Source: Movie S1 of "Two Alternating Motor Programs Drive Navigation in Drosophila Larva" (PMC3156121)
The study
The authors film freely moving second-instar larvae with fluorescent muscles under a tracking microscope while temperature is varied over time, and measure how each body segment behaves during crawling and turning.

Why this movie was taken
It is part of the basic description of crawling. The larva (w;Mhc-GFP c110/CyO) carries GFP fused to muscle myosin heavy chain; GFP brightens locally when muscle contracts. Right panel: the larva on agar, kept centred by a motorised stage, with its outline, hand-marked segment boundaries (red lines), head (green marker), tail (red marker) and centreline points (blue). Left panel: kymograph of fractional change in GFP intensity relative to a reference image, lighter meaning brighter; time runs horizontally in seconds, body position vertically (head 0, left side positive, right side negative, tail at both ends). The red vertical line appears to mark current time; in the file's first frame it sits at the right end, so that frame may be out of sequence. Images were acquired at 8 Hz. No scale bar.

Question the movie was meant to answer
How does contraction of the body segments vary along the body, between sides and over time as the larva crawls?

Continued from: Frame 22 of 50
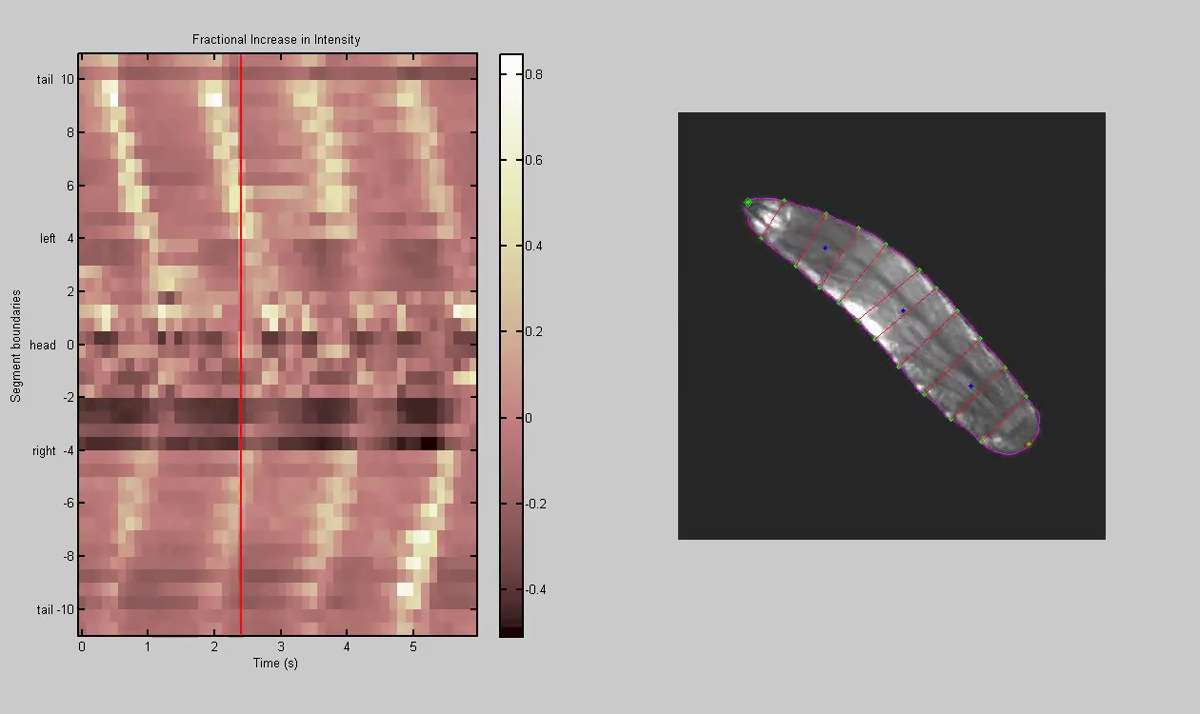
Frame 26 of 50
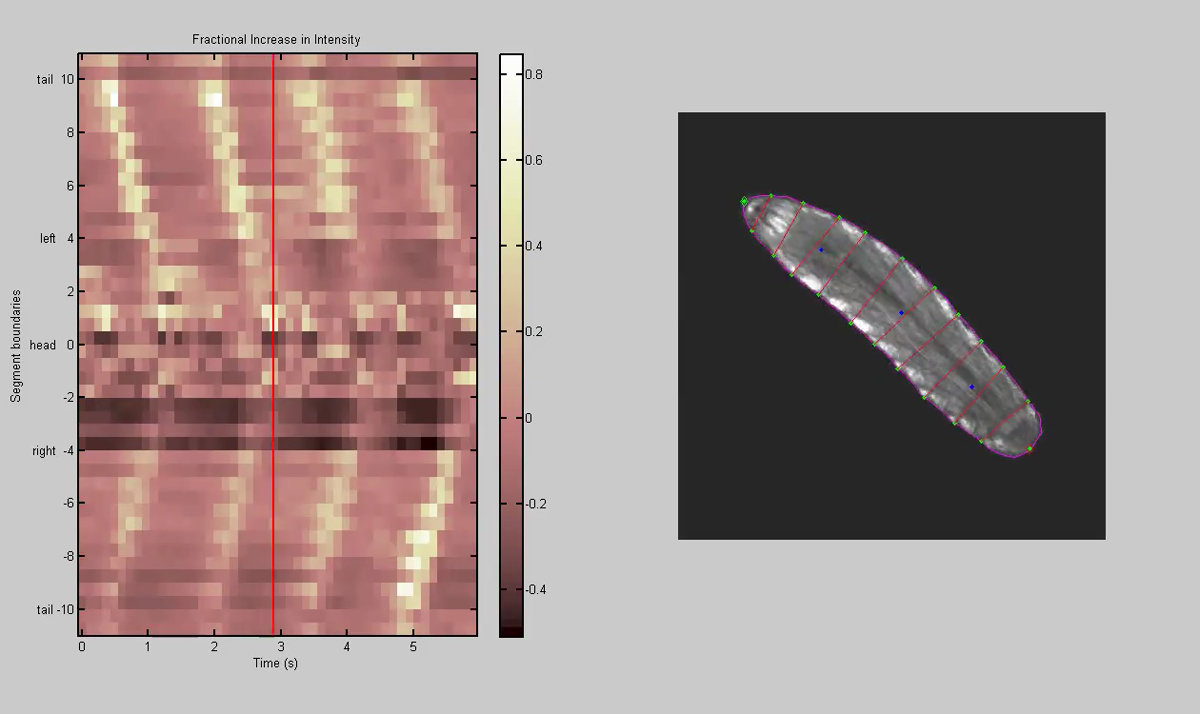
The second wave runs out through the thorax while the abdomen relaxes behind it. By about 2.65 s the strongest left-flank contraction advances another two segments, keeping its earlier pace, then fades. A weaker brightening continues into the segments behind the head on both sides, lifting the dark right anterior band as well, and the boundaries there close up. By 2.75 s the foremost segment shortens abruptly, as in the first stride. The wave therefore probably does run through the anterior segments, with muscles that these flanks show less strongly than in the first stride.

The bright internal head muscles now sit mostly behind the first boundary and have drawn back from the head tip by about 3% of body length. The head's body wall has probably folded or slid forward over them, or the head skeleton has retracted. This explains the kymograph's paired dark and bright patches at the head as displacement, at least partly, rather than contraction alone.

Recently contracted segments re-extend on both sides, and the larva lengthens by about 2%. The tail remains quiet at 2.9 s, repeating the brief pause between strides.

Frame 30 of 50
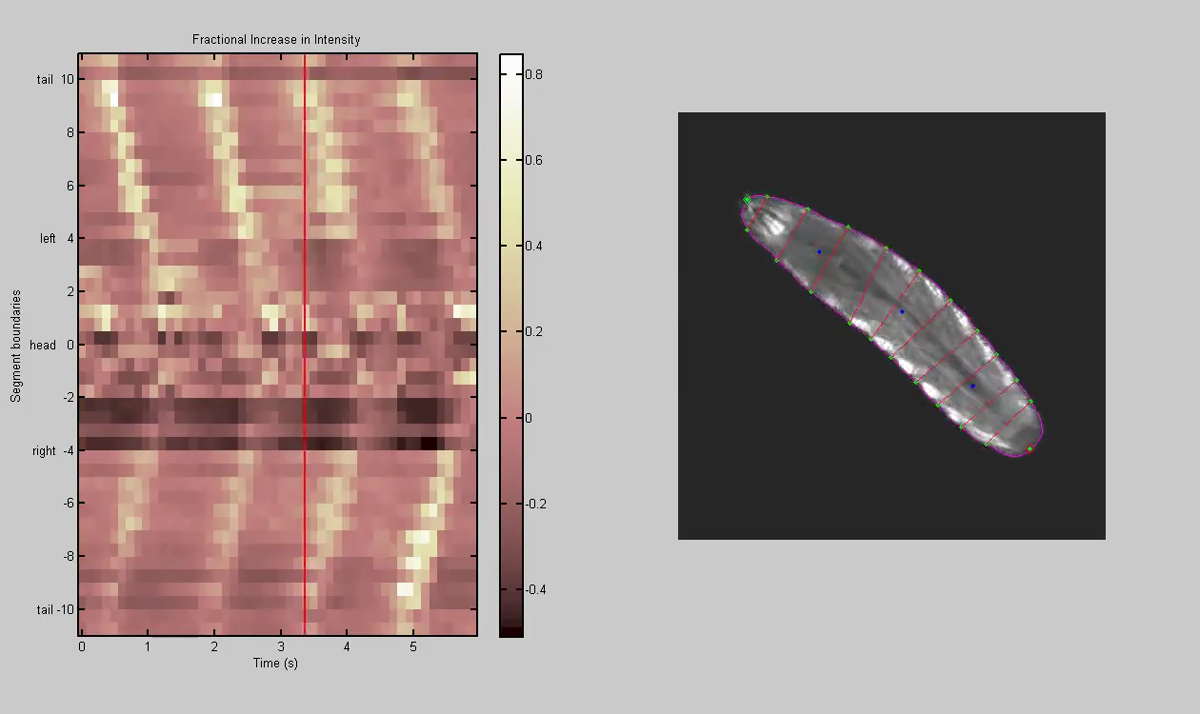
The larva ends the brief pause between strides and starts a third tail-first wave, while its front end stretches. From about 3.1 s, left-flank muscles of the rearmost abdominal segments brighten. By 3.4 s the right tail brightens faintly too, and its last boundaries have closed up progressively over several frames, so recruitment again looks paired. The gap of about 1.4 s since the previous onset fits a fairly regular rhythm.

Anterior segments contracted at 2.9 s have dimmed and lengthened markedly, so the second wave has relaxed out. A weak left mid-abdominal brightness persists ahead of the new wave, with boundaries closer there than on the right; this may be slight left bending or incomplete relaxation.

The body lengthens by about 2% and then loses that gain at 3.4 s, as the foremost segment, briefly re-extended, shortens again. The head therefore shortens at stride onset as well as at wave end. Head and tail advancing together through the gut and body fluid would keep length constant, so this shortening points more to separate head-muscle action.

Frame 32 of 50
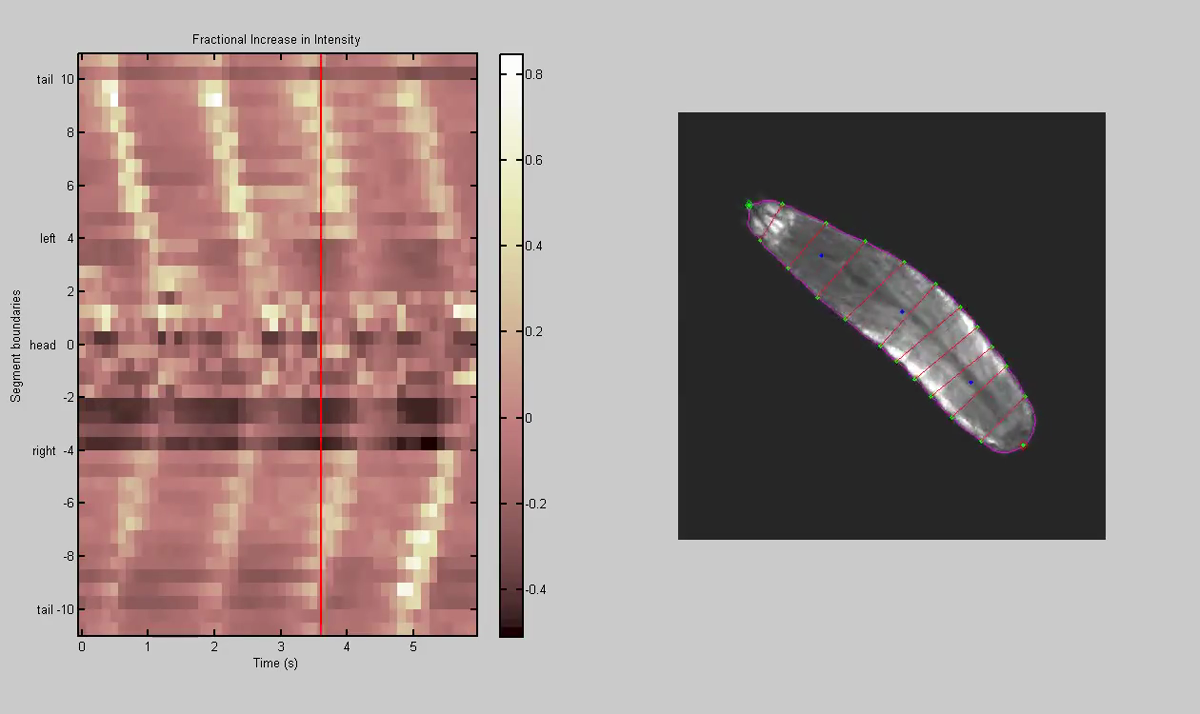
The larva's third wave is now moving from the rear into the middle of the abdomen. Between about 3.4 and 3.6 s, boundaries close up on both flanks across three or four segments just ahead of the tail, while the rearmost abdominal segment dims and re-lengthens on both sides. This repeats the earlier sequence of brief, overlapping contractions at a broadly similar pace. The GFP wavefront is less distinct on the left, probably because mid-abdominal muscles there were already bright before the wave arrived.

Right-flank muscles now brighten more clearly than at this stage of the first two waves, at the same levels as the left. The larva has also rolled: the dark line between its muscle sets, probably the midline, now runs along the centre of the body, having started well to the right. The two flanks are therefore seen more equally, and their GFP signals become more alike, as expected if paired contraction was there all along.

The body loses about 3% of its length, mostly in the first eighth of a second. The foremost segment re-extends as the wave enters mid-body, so its shortening at 3.4 s was transient, as in the first two strides.

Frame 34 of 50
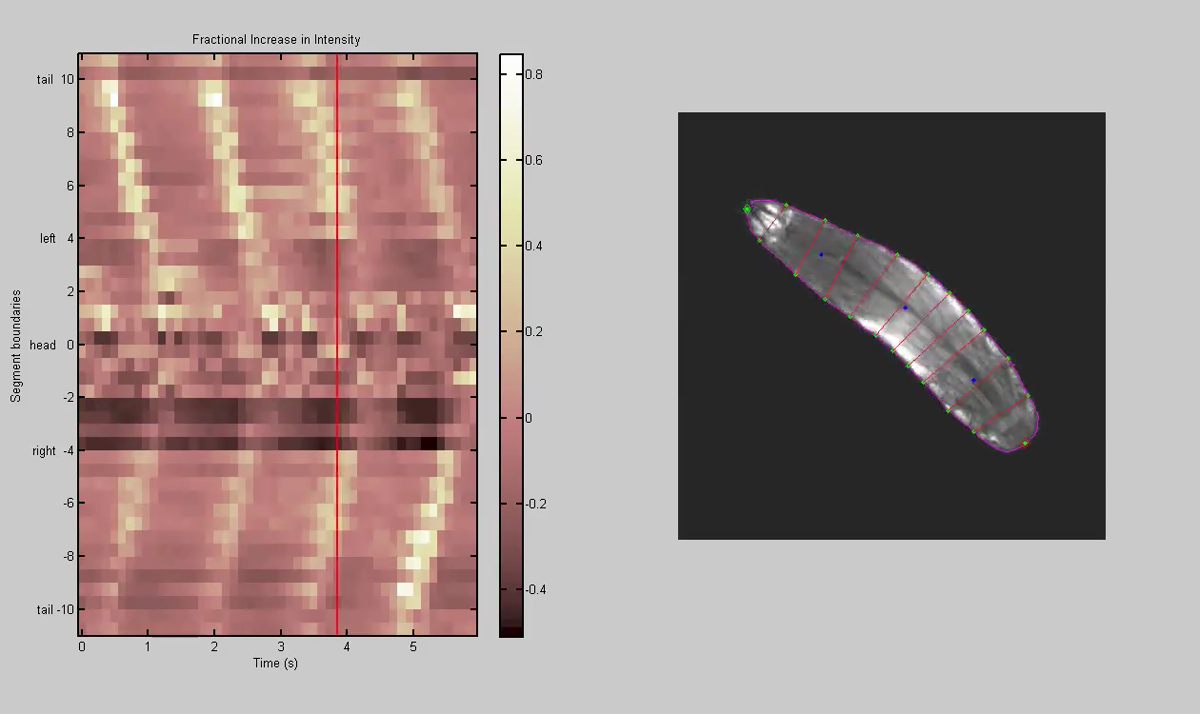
The larva's third wave is moving into the anterior half of the abdomen, and the rear is releasing. Between about 3.6 and 3.85 s, the strongest left-flank contraction advances by roughly two segments, and the segment at the wave's leading edge shortens. Three or four neighbours stay bright together, so this wave is broader than the first two, but it travels at a similar pace. The earlier left mid-abdominal brightness blurs its front.

Right-flank muscles brighten at the same body levels, and the boundaries crowd there too, so both sides again contract in step. The left boundaries are slightly closer and the body is gently curved to the left, which fits a small steering bias added to a paired wave.

Head-to-tail length is almost unchanged, as in earlier mid-strokes: rear extension offsets shortening ahead. The segments behind the head remain dim, as the wave has not yet reached them.

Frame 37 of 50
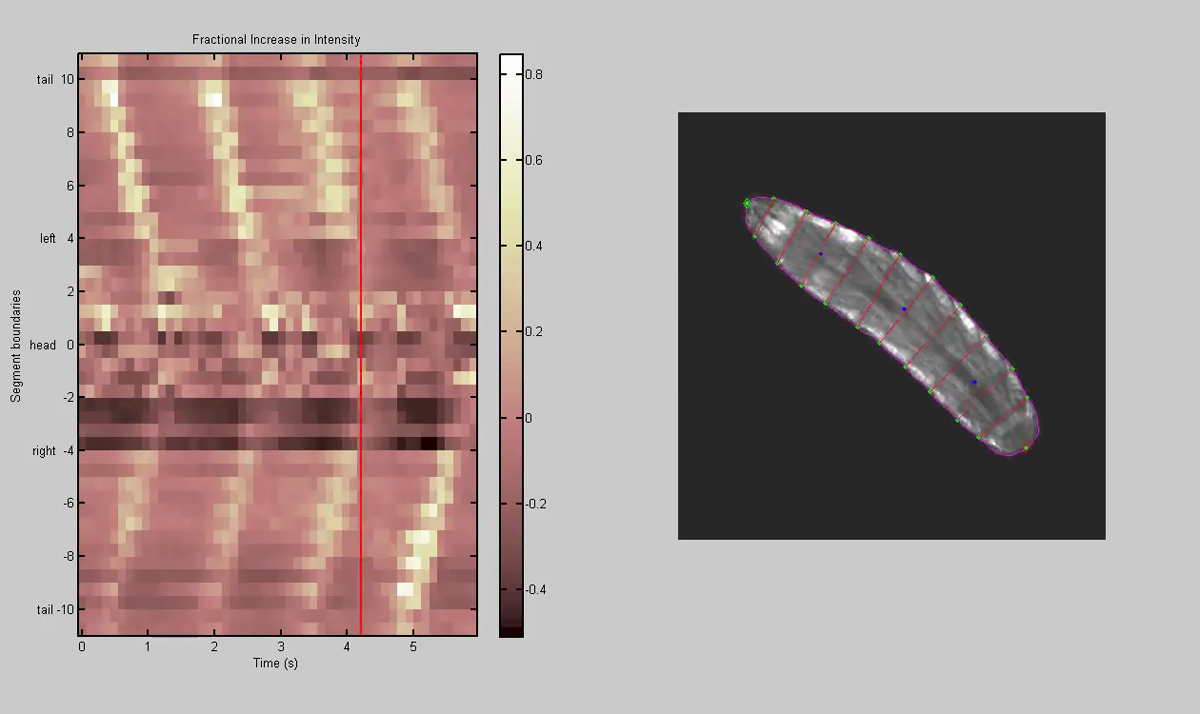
The third wave leaves the abdomen and runs into the thorax, while the segments behind it relax. Between about 3.85 and 4.1 s, middle abdominal segments dim and lengthen on both flanks, by well over half by 4.2 s, while shortening passes to segments just behind the thin front end. The wave thus covers two to three segments in a quarter second, the same pace as earlier strides.

As before, the foremost segment shortens abruptly first, at 4.1 s, leaving the bright head muscles mostly behind its boundary; the segment behind it stretches, then shortens by 4.2 s. The head muscles also draw back from the tip. This repeated order suggests head folding or retraction is a regular part of the stride.

At 4.2 s the right anterior flank brightens too, lifting the kymograph's dark band. This is more direct evidence that those muscles contract when the wave arrives, now that continued rolling brings more of the right side into view. The larva lengthens by about 2%, keeps its slight left curve, and shows no new tail contraction.

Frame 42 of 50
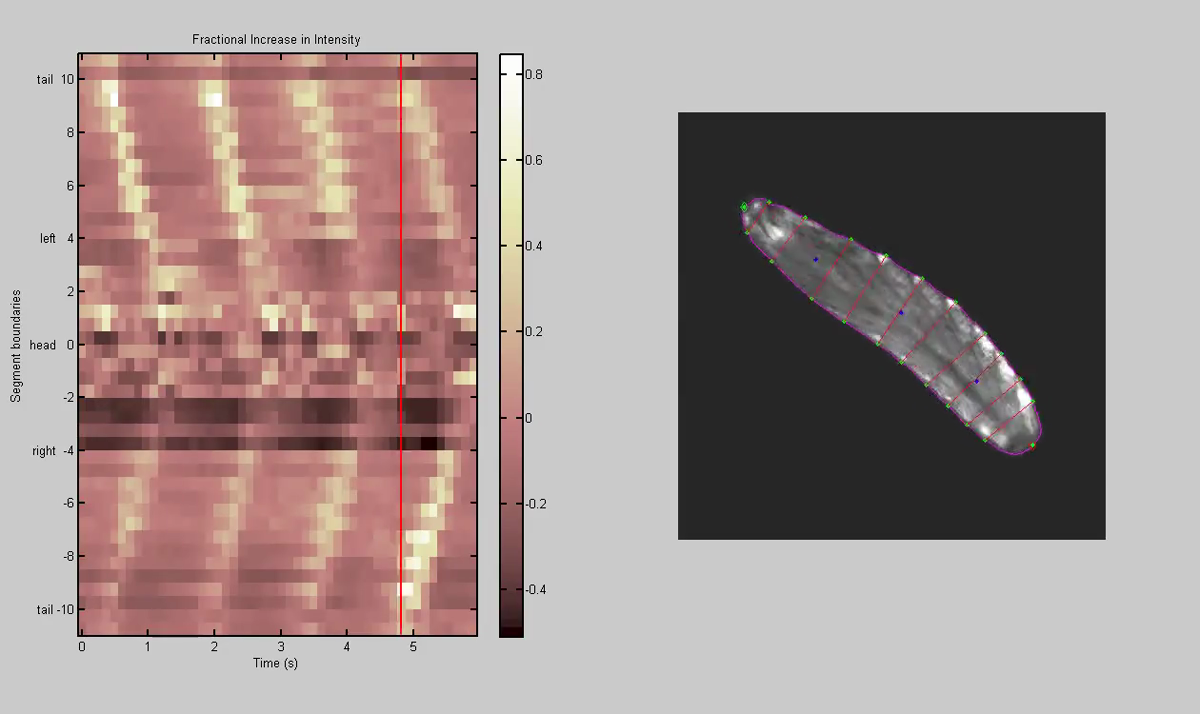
The larva finishes its third wave, rests its abdomen, and launches a fourth from the tail. Anterior contraction lingers through about 4.7 s while the head extends, lengthening the body by about 4%. At 4.8 s the segments behind the head dim and stretch into a narrower front end, just as the tail is recruited, so anterior release and tail restart overlap, as at the second wave's onset. The onset interval is again about 1.5 s.

Rear boundaries close up on both flanks, but the right now brightens far more, to about 0.75 at the tail against about 0.45 on the left, reversing the early bias. The larva has rolled further over the same interval: the dark line between its muscle sets moves from near the centre to about a third of the way in from the left flank, the mirror of where it lay in the first wave. Roll alone could therefore explain the reversal, and because both sides shorten, contraction still looks paired.

The body loses about 3% of its length, and the foremost segment shortens as the tail contracts, as at earlier onsets. A head and tail that simply advanced together would keep length constant, so head muscles timed to stride onset are the more likely cause.

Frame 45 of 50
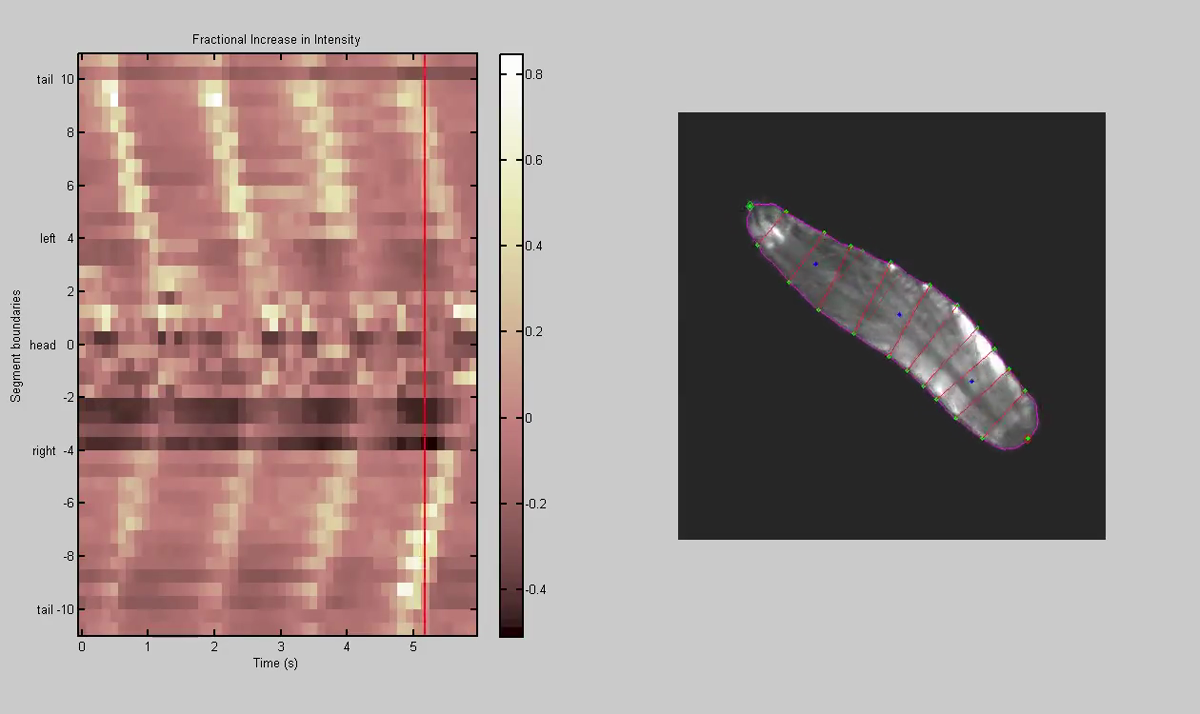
The larva's fourth wave moves from the tail into the middle abdomen, and the muscles that started it begin to relax. Between about 4.8 and 5.2 s, the strongest contraction advances by roughly two segments, with three or four neighbours active together. The boundaries ahead close up on both sides, while the rearmost abdominal segments dim and one visibly lengthens.

The right flank stays far brighter, but the left boundaries close up at least as much and the body keeps a gentle left curve in its rear half. GFP brightness therefore does not rank shortening between sides. The dark midline-like stripe still lies toward the left flank, so the larva remains rolled and its right muscles are probably the better exposed; stronger right-side drive is not needed to explain the signal.

The body loses about another 4% of its length by about 5.05 s, then holds steady as rear release begins to balance shortening ahead. The foremost segment progressively re-extends, so its shortening at stride onset was again brief. Segments behind the head remain dim on both sides, probably relaxed and stretched, which deepens the dark right anterior band.

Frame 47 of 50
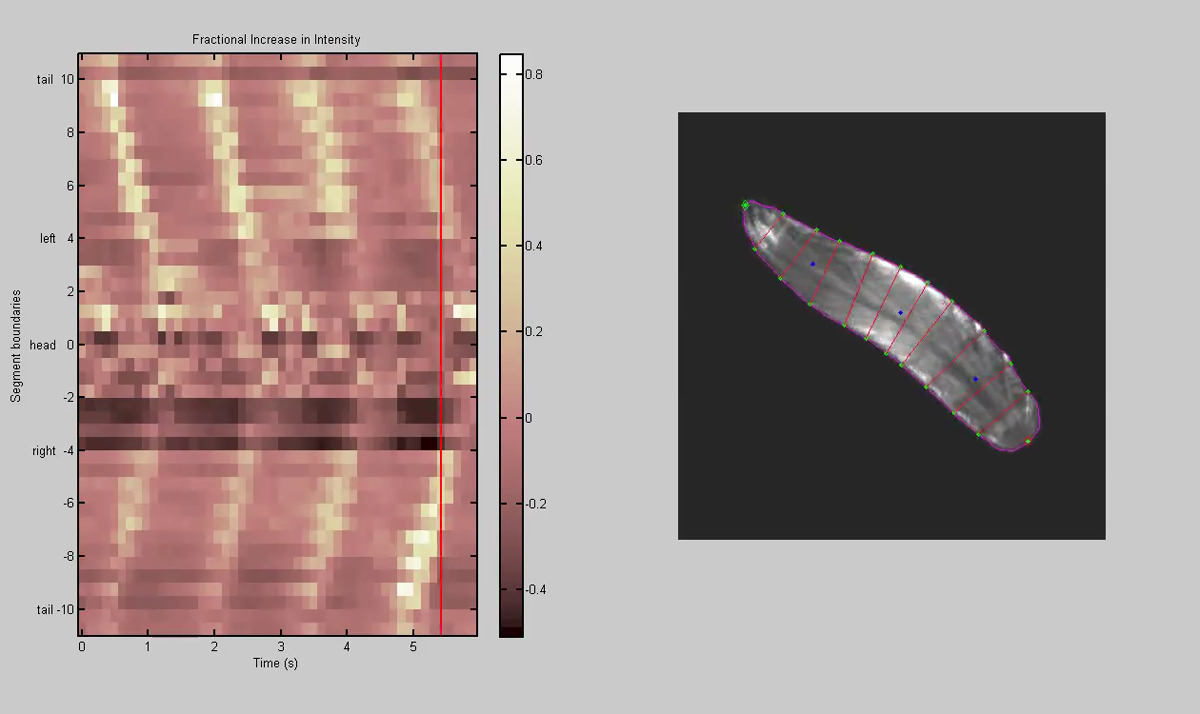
The larva's fourth wave crosses into the anterior abdomen as the rear releases. Between about 5.2 and 5.4 s, the strongest contraction moves forward by roughly two segments, about eight per second, within the earlier range. Most of the length change falls in the last eighth of a second: the segment at the wave's leading edge shortens by about 40% on both flanks, while two segments just leaving contraction lengthen by nearly half on the right. Head-to-tail length rises by only 1–2%, so this rapid release offsets the shortening ahead.

The left flank now looks clearly bright too, yet its kymograph rise stays smaller than the right's. Left boundaries remain slightly closer and the gentle left curve persists, again separating GFP brightness from the amount of shortening.

The foremost segment still extends slightly and has not folded. The segments behind the head remain mostly dim, but the dark right anterior band begins to lift, consistent with contraction approaching.

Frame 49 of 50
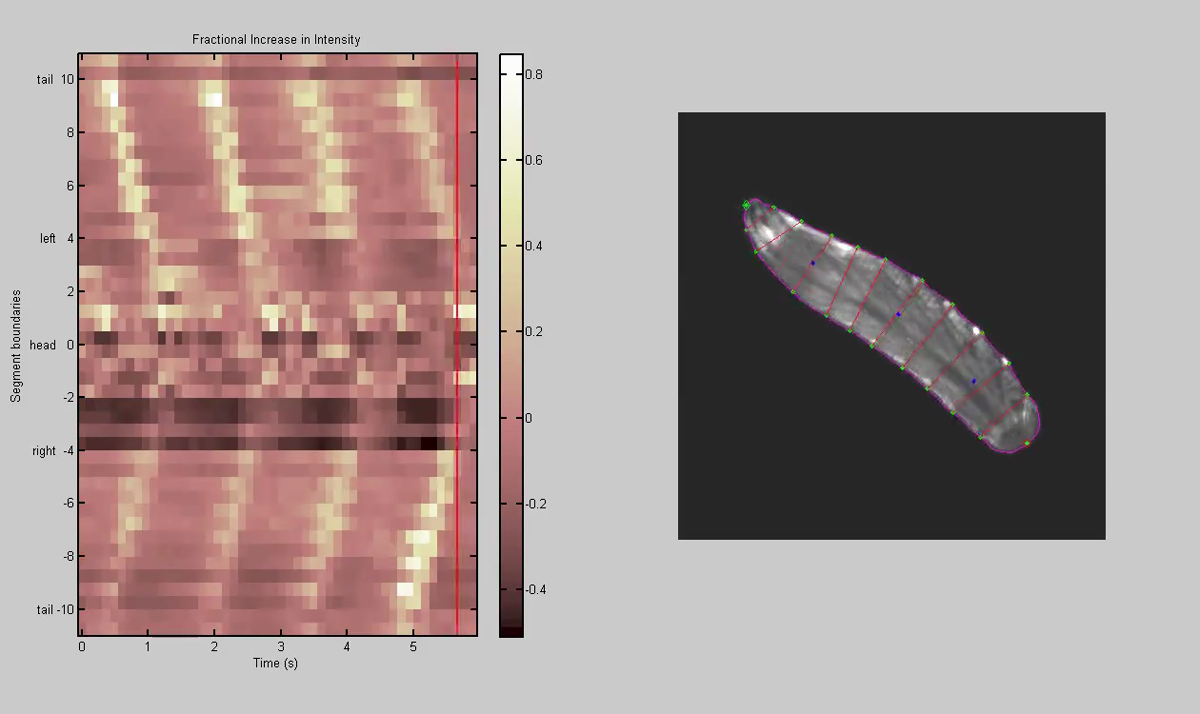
The larva's fourth wave leaves the abdomen and runs into the thorax, releasing the middle abdominal segments quickly. Between about 5.4 and 5.7 s these segments dim on both sides. Most of their lengthening comes in the first eighth of a second, when one left segment nearly doubles in length. Contraction is now strongest in the right-flank muscles close behind the head, and the dark right anterior band lifts again, as when the third wave arrived.

The foremost segment shortens by more than a third over two frames, starting while the next segments are still stretched, and the bright head muscles again lie mostly behind the first boundary. Head folding before full thoracic shortening has thus recurred in every stride. The second segment also measures shorter on the left, but only in one frame with an oblique boundary, so this is not secure.

Head-to-tail length is unchanged, so abdominal release balances anterior shortening, and the tail stays quiet. The front of the body bends by only a few degrees. The bright anterior flank in the opening image is therefore probably this wave's end, more than a head bend.

